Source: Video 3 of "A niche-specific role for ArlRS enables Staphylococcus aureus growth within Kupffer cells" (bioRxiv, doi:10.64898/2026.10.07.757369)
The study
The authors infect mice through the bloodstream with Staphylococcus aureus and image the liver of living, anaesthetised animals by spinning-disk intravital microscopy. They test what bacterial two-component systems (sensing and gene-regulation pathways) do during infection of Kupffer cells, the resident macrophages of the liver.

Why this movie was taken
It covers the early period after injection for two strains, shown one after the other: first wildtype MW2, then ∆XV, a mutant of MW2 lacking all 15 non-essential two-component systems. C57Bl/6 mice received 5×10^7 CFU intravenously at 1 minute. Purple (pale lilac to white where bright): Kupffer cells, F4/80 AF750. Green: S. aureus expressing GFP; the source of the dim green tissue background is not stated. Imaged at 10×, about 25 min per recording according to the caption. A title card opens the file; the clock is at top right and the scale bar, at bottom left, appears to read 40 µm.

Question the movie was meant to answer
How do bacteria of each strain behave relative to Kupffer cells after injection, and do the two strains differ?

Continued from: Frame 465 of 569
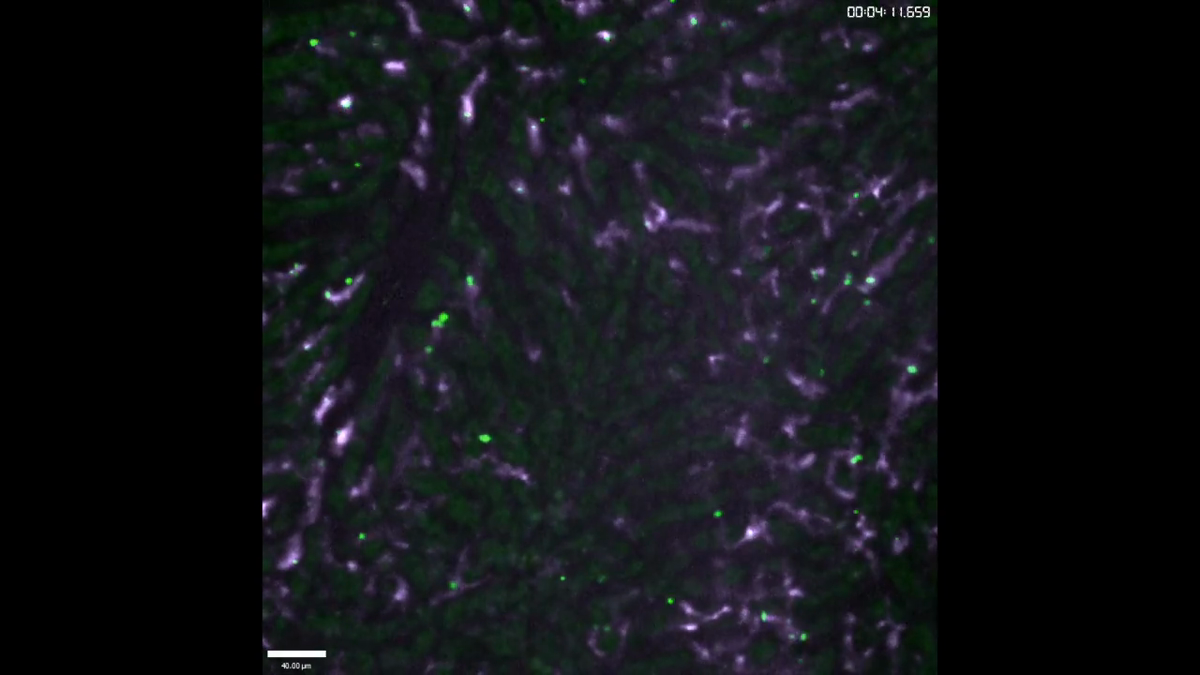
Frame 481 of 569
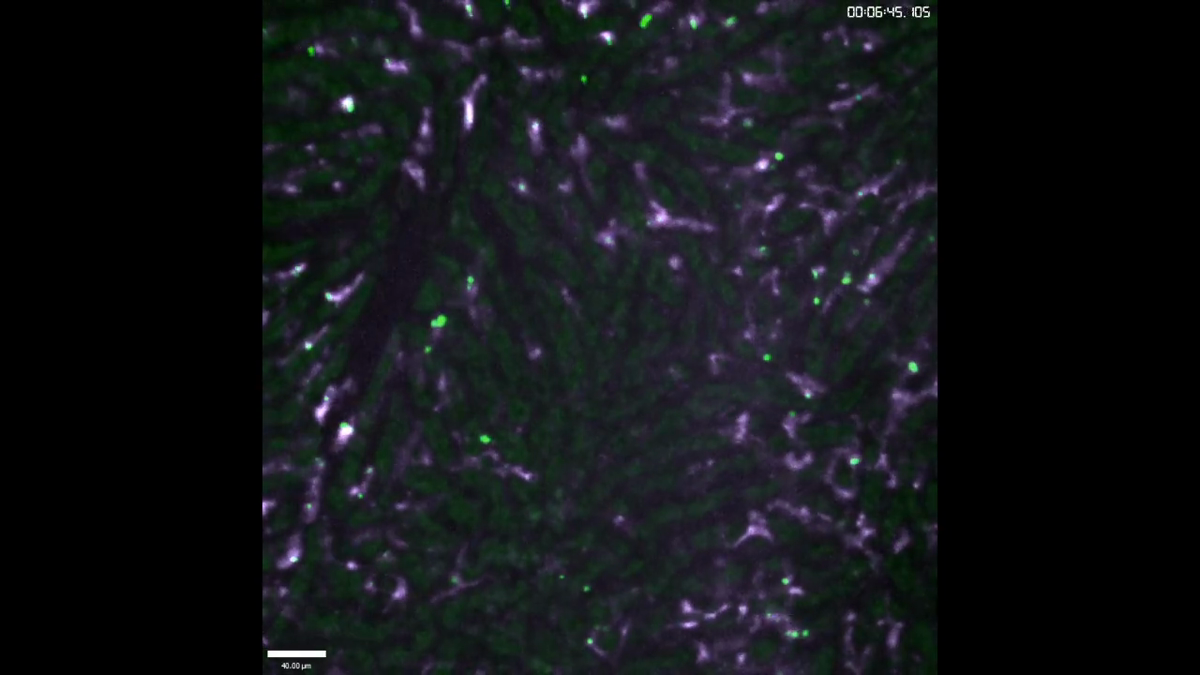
Kupffer cells are still capturing ∆XV, but more slowly, and the field is moving toward retention. At 5:29 new foci appear beside one F4/80-positive cell and on the tip of another, and both persist to 6:45. Streaks inside the large vessel at 4:50 and among the macrophages at 6:26 show that some cocci still circulate. Bright spots in the F4/80-poor patch at 4:50 and 5:29 are gone one time point later, so bacteria there probably pass by or bind only briefly.

Retention is again imperfect: one macrophage's new focus dims abruptly after 5:09, and the two-ended cell beside the vessel has lost one of its foci. Wildtype showed similar losses, so this is not evidence of weaker binding. The paired foci near the vessel pack into one body, probably gathered by a captor.

A separate ring-shaped macrophage fills in its gap between about 5:09 and 6:07, with faint GFP within it. It may be closing around cocci, though a focus shift could look the same.

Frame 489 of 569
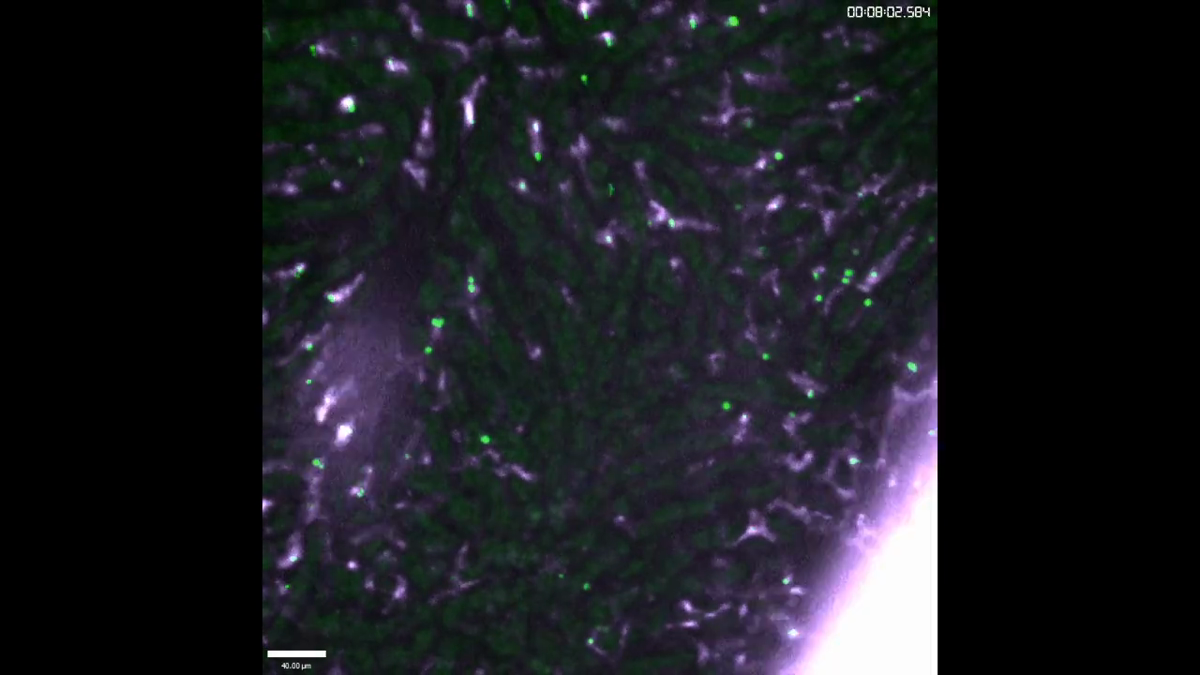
Kupffer cells are still capturing ∆XV seven minutes after injection, so the circulating pool is low but not exhausted. A new GFP focus settles beside an F4/80-positive cell in the macrophage-rich region by 7:04, and another sits at the end of an elongated macrophage by 7:23; both hold to 8:02. Nearby, a single focus becomes a close pair, again too quickly for division. The ring-shaped macrophage keeps its earlier focus, consistent with firm binding or uptake.

Other encounters are brief. A large focus in the F4/80-poor tissue is present only at 7:04, probably a passing clump, and a small jagged signal at 8:02 suggests cocci still moving. One bright body near the top of the field is also lost, by detachment or movement out of focus. Late arrest alongside some loss does not yet separate ∆XV from wildtype.

The transient F4/80-channel flares at 7:04 and 8:02 are probably optical, and they hide some foci.

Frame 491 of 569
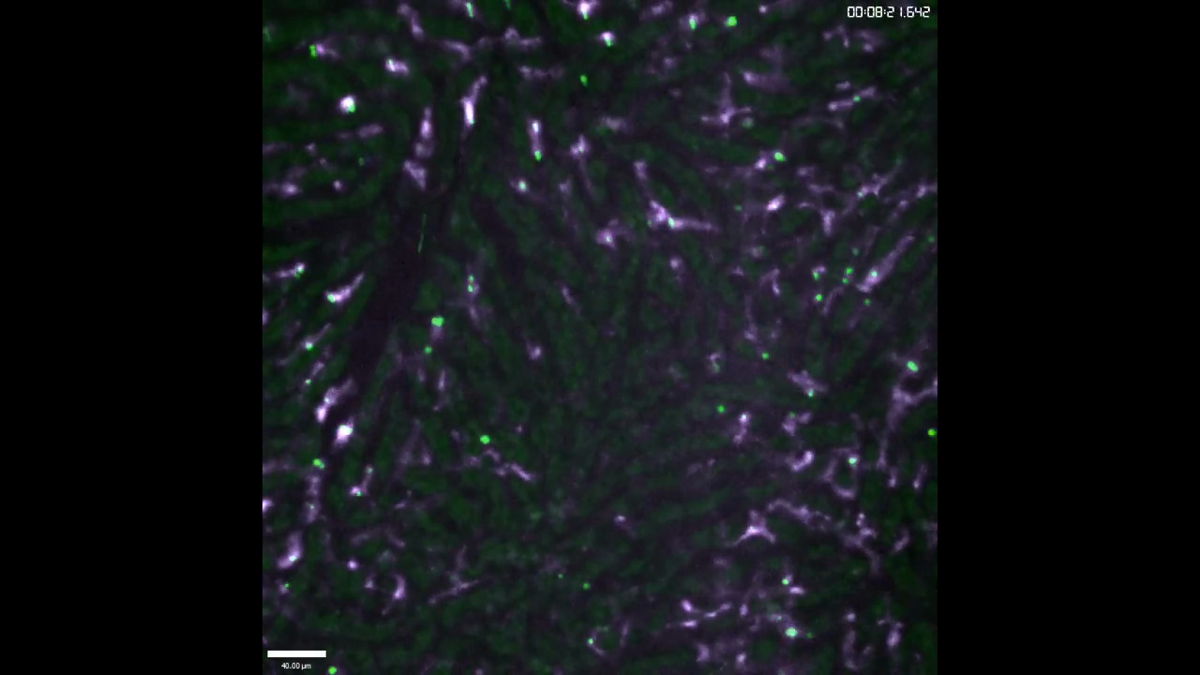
At 8:21 some ∆XV still circulate: a thin GFP streak lies within the large vessel, so capture has not emptied the blood. A new focus also appears at the field's edge, but one time point cannot show whether it has arrested. The small jagged signal from 8:02 is gone, as expected of cocci in transit.

Most captured bacteria stay with their Kupffer cells, including the focus on the ring-shaped macrophage. One focus in the F4/80-poor tissue shifts by a few micrometres while its neighbours hold still, so those cocci may be rolling slowly or only loosely tethered. Several foci dim within this one 19 s step, and one F4/80-positive cell loses most of its GFP. Detachment or a slight change in focal depth explains this better than killing.

With the F4/80-channel flare gone, Kupffer cells and foci are visible beneath it; the bright bodies there were at least partly masked, so they are not new captures.

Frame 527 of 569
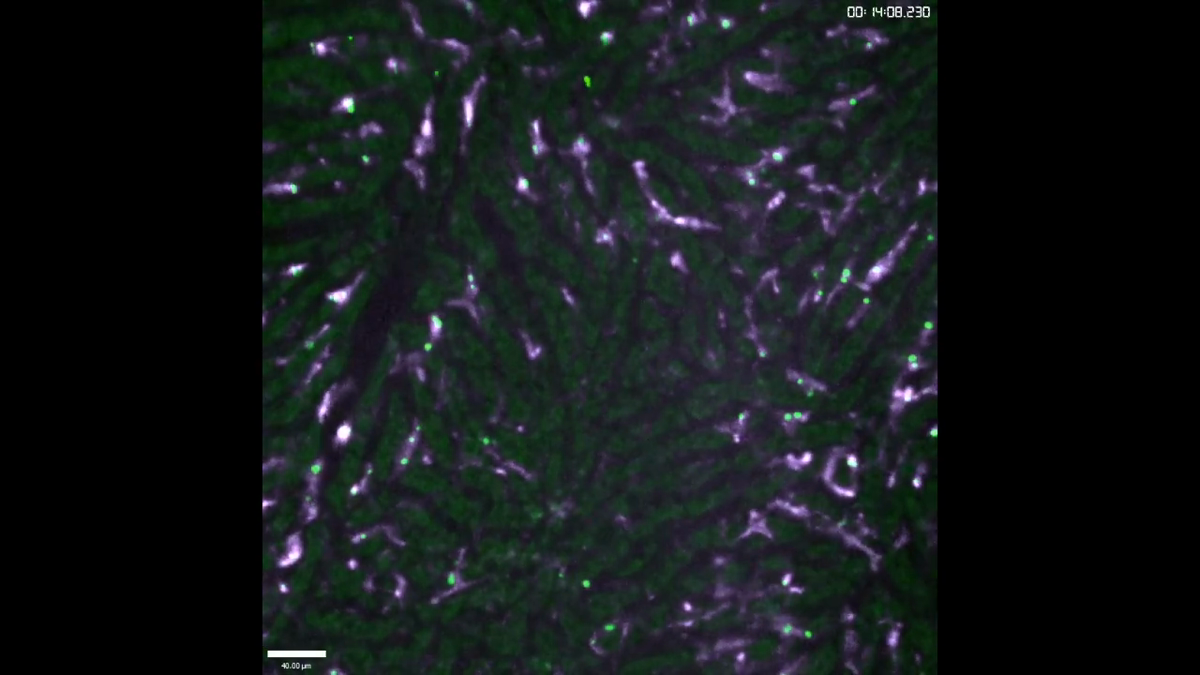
Kupffer cells are now mostly retaining ∆XV, though a slow trickle of capture continues to about 12 minutes. One macrophage in the macrophage-rich region with little GFP at 8:21 gains a focus by 10:17 to 11:15. A second joins it by 12:12, and both hold to 14:08, again a stepwise addition that looks like arrival, not division. Another focus settles at the field's edge by 11:15 and stays. The last clear streak is at 9:19; compact bodies present for only one image at 10:36 and 13:30 suggest that a few cocci still pass later.

The ring-shaped cell and the cluster near the long macrophage keep their bacteria. By contrast, the brightest focus in the F4/80-poor tissue, held since 1:37, loses about two thirds of its GFP in small steps between 8:21 and 14:08. Its slow decline differs from the abrupt losses seen before and fits gradual dispersal, GFP quenching or slow focal drift. Beside the vessel, a bright focus loses GFP as F4/80 becomes prominent there, which could mean engulfment, partial loss or a change of focal depth. F4/80 processes sharpen gradually across the field over this period, favouring a depth change, so some apparent additions may be bacteria coming into focus. The sharper view also reveals that one apparently unattached focus lies at a macrophage's tip; binding outside Kupffer cells was therefore probably overestimated. No clear difference from wildtype has emerged.

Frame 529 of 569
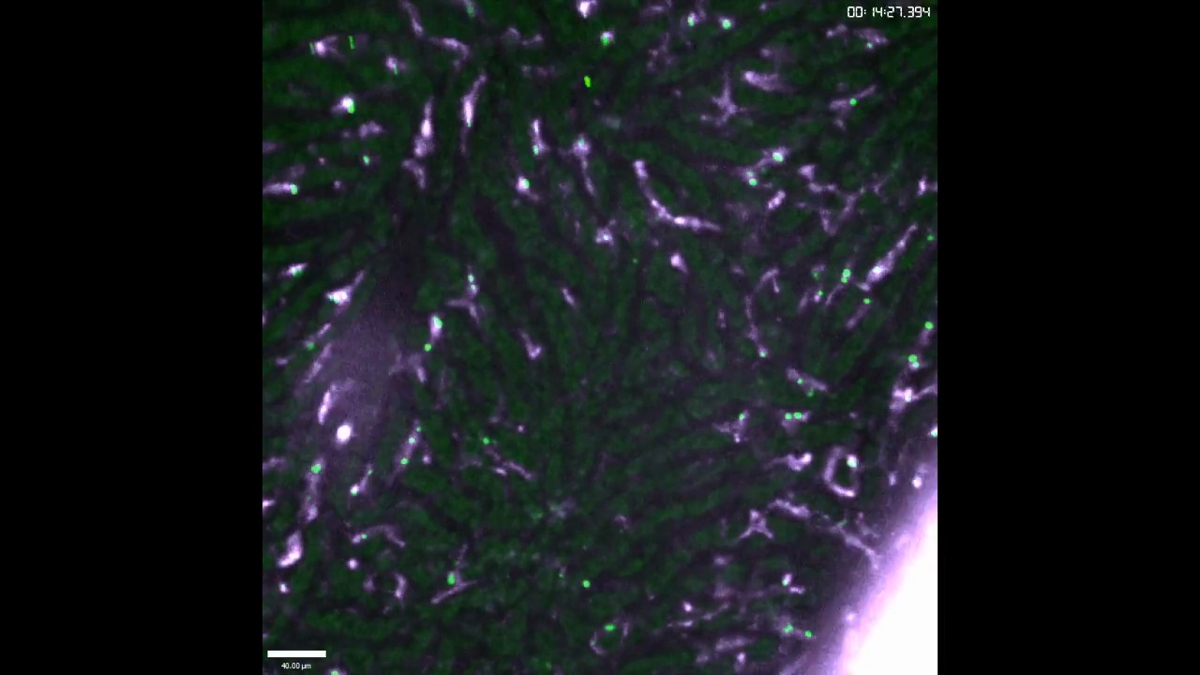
Kupffer cells keep holding ∆XV through this 19 s step, with no clear new stable focus. The ring-shaped macrophage keeps its bacteria, and the close pair and the cluster near the long macrophage stay in place, as expected of cocci firmly bound or already engulfed.

Near one F4/80-positive cell by the field's edge, a small GFP spot is drawn out into a short streak. Bacteria have been seen at that site for minutes, and the neighbouring macrophage looks striped in the same image, so this is probably a held focus smeared by local tissue movement, such as breathing, and not a coccus travelling in blood. Another tiny spot nearer the large vessel, present only in the previous image, disappears; it may have been a passing coccus.

The F4/80-channel flare covering one corner is too abrupt and broad to be a macrophage response, and it hides captors beneath it. The fainter haze in the large vessel could be the same optical effect or out-of-focus labelled material in blood. Neither says anything about a strain difference.

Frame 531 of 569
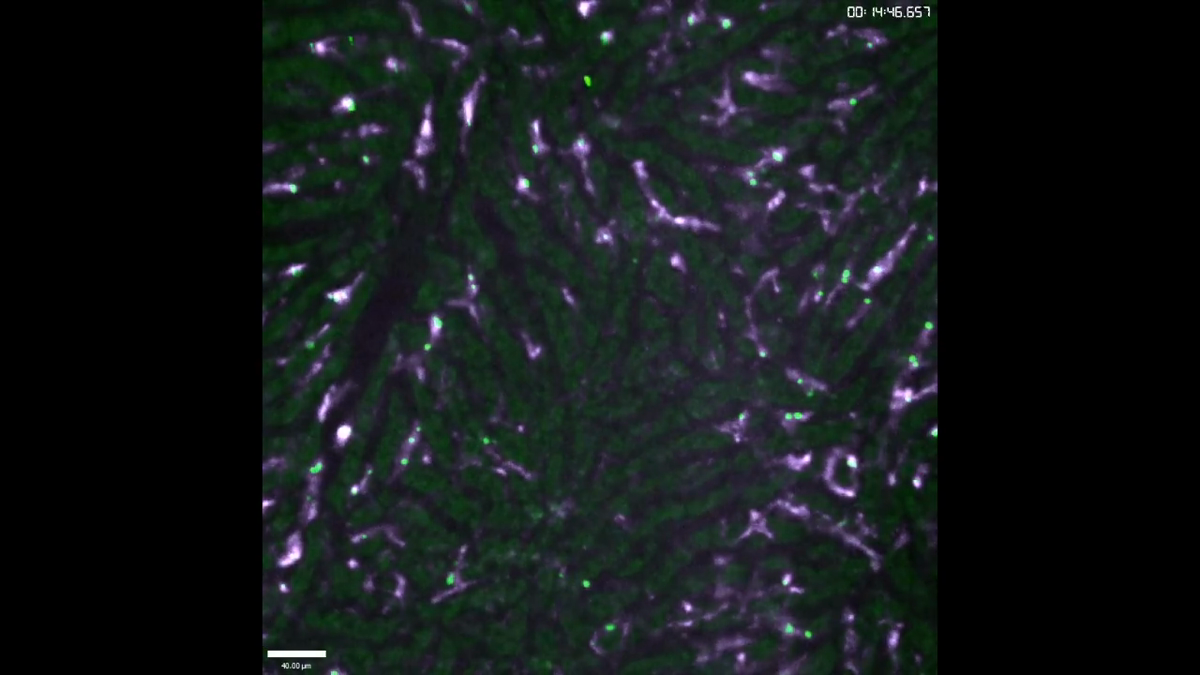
Kupffer cells are still retaining ∆XV at 14:46, with no clear new capture or loss over this 19 s step. The ring-shaped macrophage, the close pair and the foci around the long macrophage all keep their bacteria in place, as expected of cocci firmly bound or already engulfed.

The focus that was drawn into a streak at 14:27 has shrunk to a small spot at the same site, and the neighbouring macrophage has lost its stripes. Both changing together supports brief local tissue movement acting on held bacteria.

The haze in the large vessel vanished along with the corner flare, favouring a shared optical cause over labelled material in blood. The Kupffer cells uncovered there carry few obvious GFP foci, so the flare was not hiding a large bacterial load. Nothing here separates ∆XV from wildtype.

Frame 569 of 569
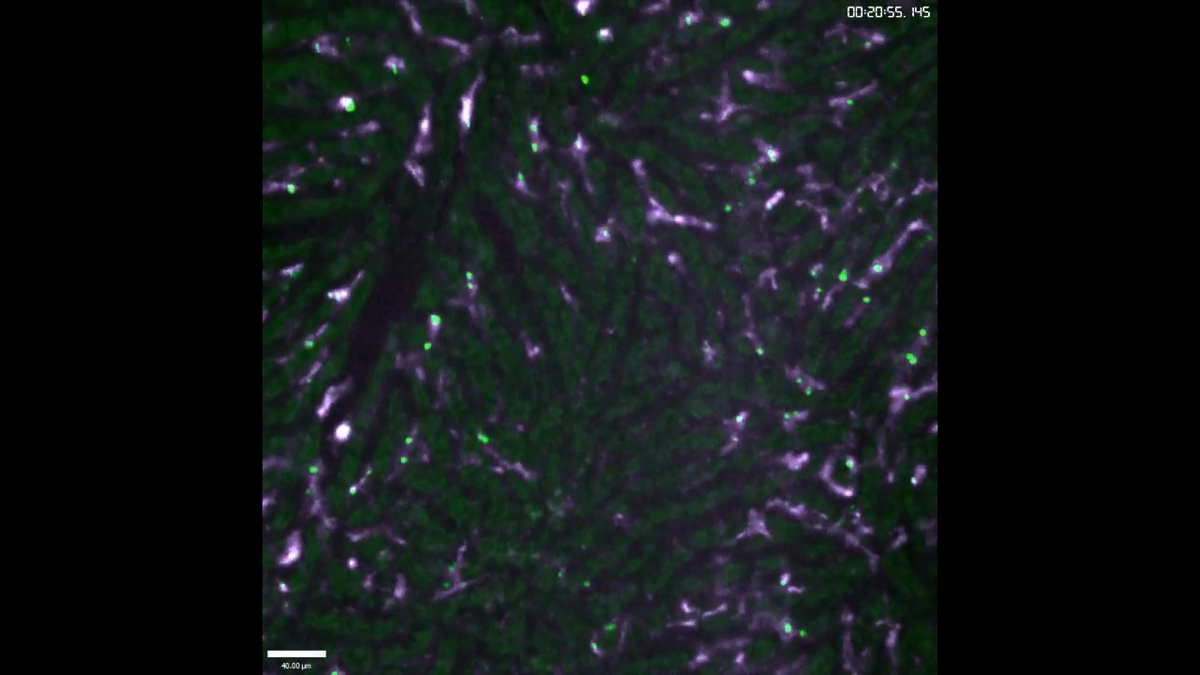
Kupffer cells end the ∆XV recording mostly retaining their cocci, and total GFP in the foci stays level, so there is no sign of net growth. The blood is still not quite clear: at 16:43 a short, bright streak lies among the sinusoids of the macrophage-rich region and is gone one image later, as expected of a coccus in transit. Late arrest continues too. A small focus appears below the ring-shaped cell at 15:44 and another elsewhere in that region by 18:58; both are still present at 20:55, the first only faintly. Capture therefore runs past the 12 minutes I estimated, at a very low rate.

The captors are still remodelling. From about 17:00 to 18:00 the ring-shaped macrophage opens further on one side but keeps its focus. A close pair becomes one elongated body by 18:00, probably packed together by its captor. In the F4/80-poor tissue, one long-held focus fades to about a quarter of its 17:00 brightness by the end, whereas the brightest one there, which had been dimming for minutes, recovers about twofold. That recovery favours a changing focal depth, or fresh arrivals, over killing or GFP quenching at that site.

Both strains thus show prompt arrest, repeated catching and mostly stable retention. Losing the 15 systems causes no obvious defect here, consistent with capture through host receptors and conserved surface features, but one field per strain cannot establish equal rates or later intracellular fate.

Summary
Kupffer cells are macrophages anchored in liver sinusoids, where they strip bacteria from flowing blood and hold them. No compact GFP foci were present beforehand (wildtype frames 197 to 203; ∆XV until 0:58). In both recordings bacteria first appear in the fifth image: 1:17 for ∆XV, about 20 s after injection, and about 1:15 for wildtype if its 25 min are spread evenly over its images, since no clock is visible there. Wildtype foci rose to about 30 within 2 min of that and to a plateau near 44 by frame 269, about 11 min, then stayed level to frame 361. ∆XV foci rose to about 42 by 3:52 and 54 by 7:43; a further rise to about 70 by 11 min came while the F4/80 image sharpened, so part of it is probably focus. Total GFP in foci climbed with these arrivals and then levelled off, which reports capture, not growth. Streaks of moving ∆XV cocci were frequent early, rare after 9:19 and last seen at 16:43; single new foci appeared as late as 15:44 and 18:58. Most foci persisted, while a few vanished, faded or flickered. Binding, engulfment and killing cannot be separated at this magnification.

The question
Both strains are caught quickly by Kupffer cells and mostly kept there, with similar repeated catching and occasional loss. I saw no clear difference, so losing 15 two-component systems does not abolish capture. Wildtype capture and retention are seen in frames 269, 341 and 361; ∆XV capture in 461 to 489, and its retention in 491 to 569. About half of the wildtype plateau, and about half of the ∆XV foci present at 8 min, were in place within roughly a minute of first arrival. The movie answers the behaviour part well, but the comparison only partly. There is one field per strain, Kupffer cell layout and focus differ, and the wildtype view lacks a clock and scale bar and is framed differently. More moving cocci were seen for ∆XV, which could reflect the vessel in view or image sharpness. These counts cannot establish equal rates, and later survival is not tested.

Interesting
1. Single Kupffer cells catch repeatedly, while similar neighbours stay empty. Receptor level, local flow or an already bound clump could favour further capture. I am fairly sure of repeated addition, but not of its cause. Counting arrivals per cell, with CRIg blockade and labelled plasma to map flow, would test this.

2. Some held foci dim and then brighten at the same site. A wildtype focus below the dark vessel blinks between images, and the brightest ∆XV focus in F4/80-poor tissue falls to about a quarter of its early GFP by 13:30, then roughly doubles by 20:55. Movement through the focal plane is likelier than quenching or killing, though fresh arrivals could contribute. I am confident of the changes, not of the cause. Faster z-stacks with a pH-insensitive second label would separate these.

3. Some captors change shape: the ring-shaped ∆XV macrophage opens at about 17:00 to 18:00 while keeping its focus. This could be remodelling after uptake or normal probing. Confidence is moderate for the change, low for a link to bacteria. Uninfected controls, a membrane reporter and staining for extracellular bacteria would test it.

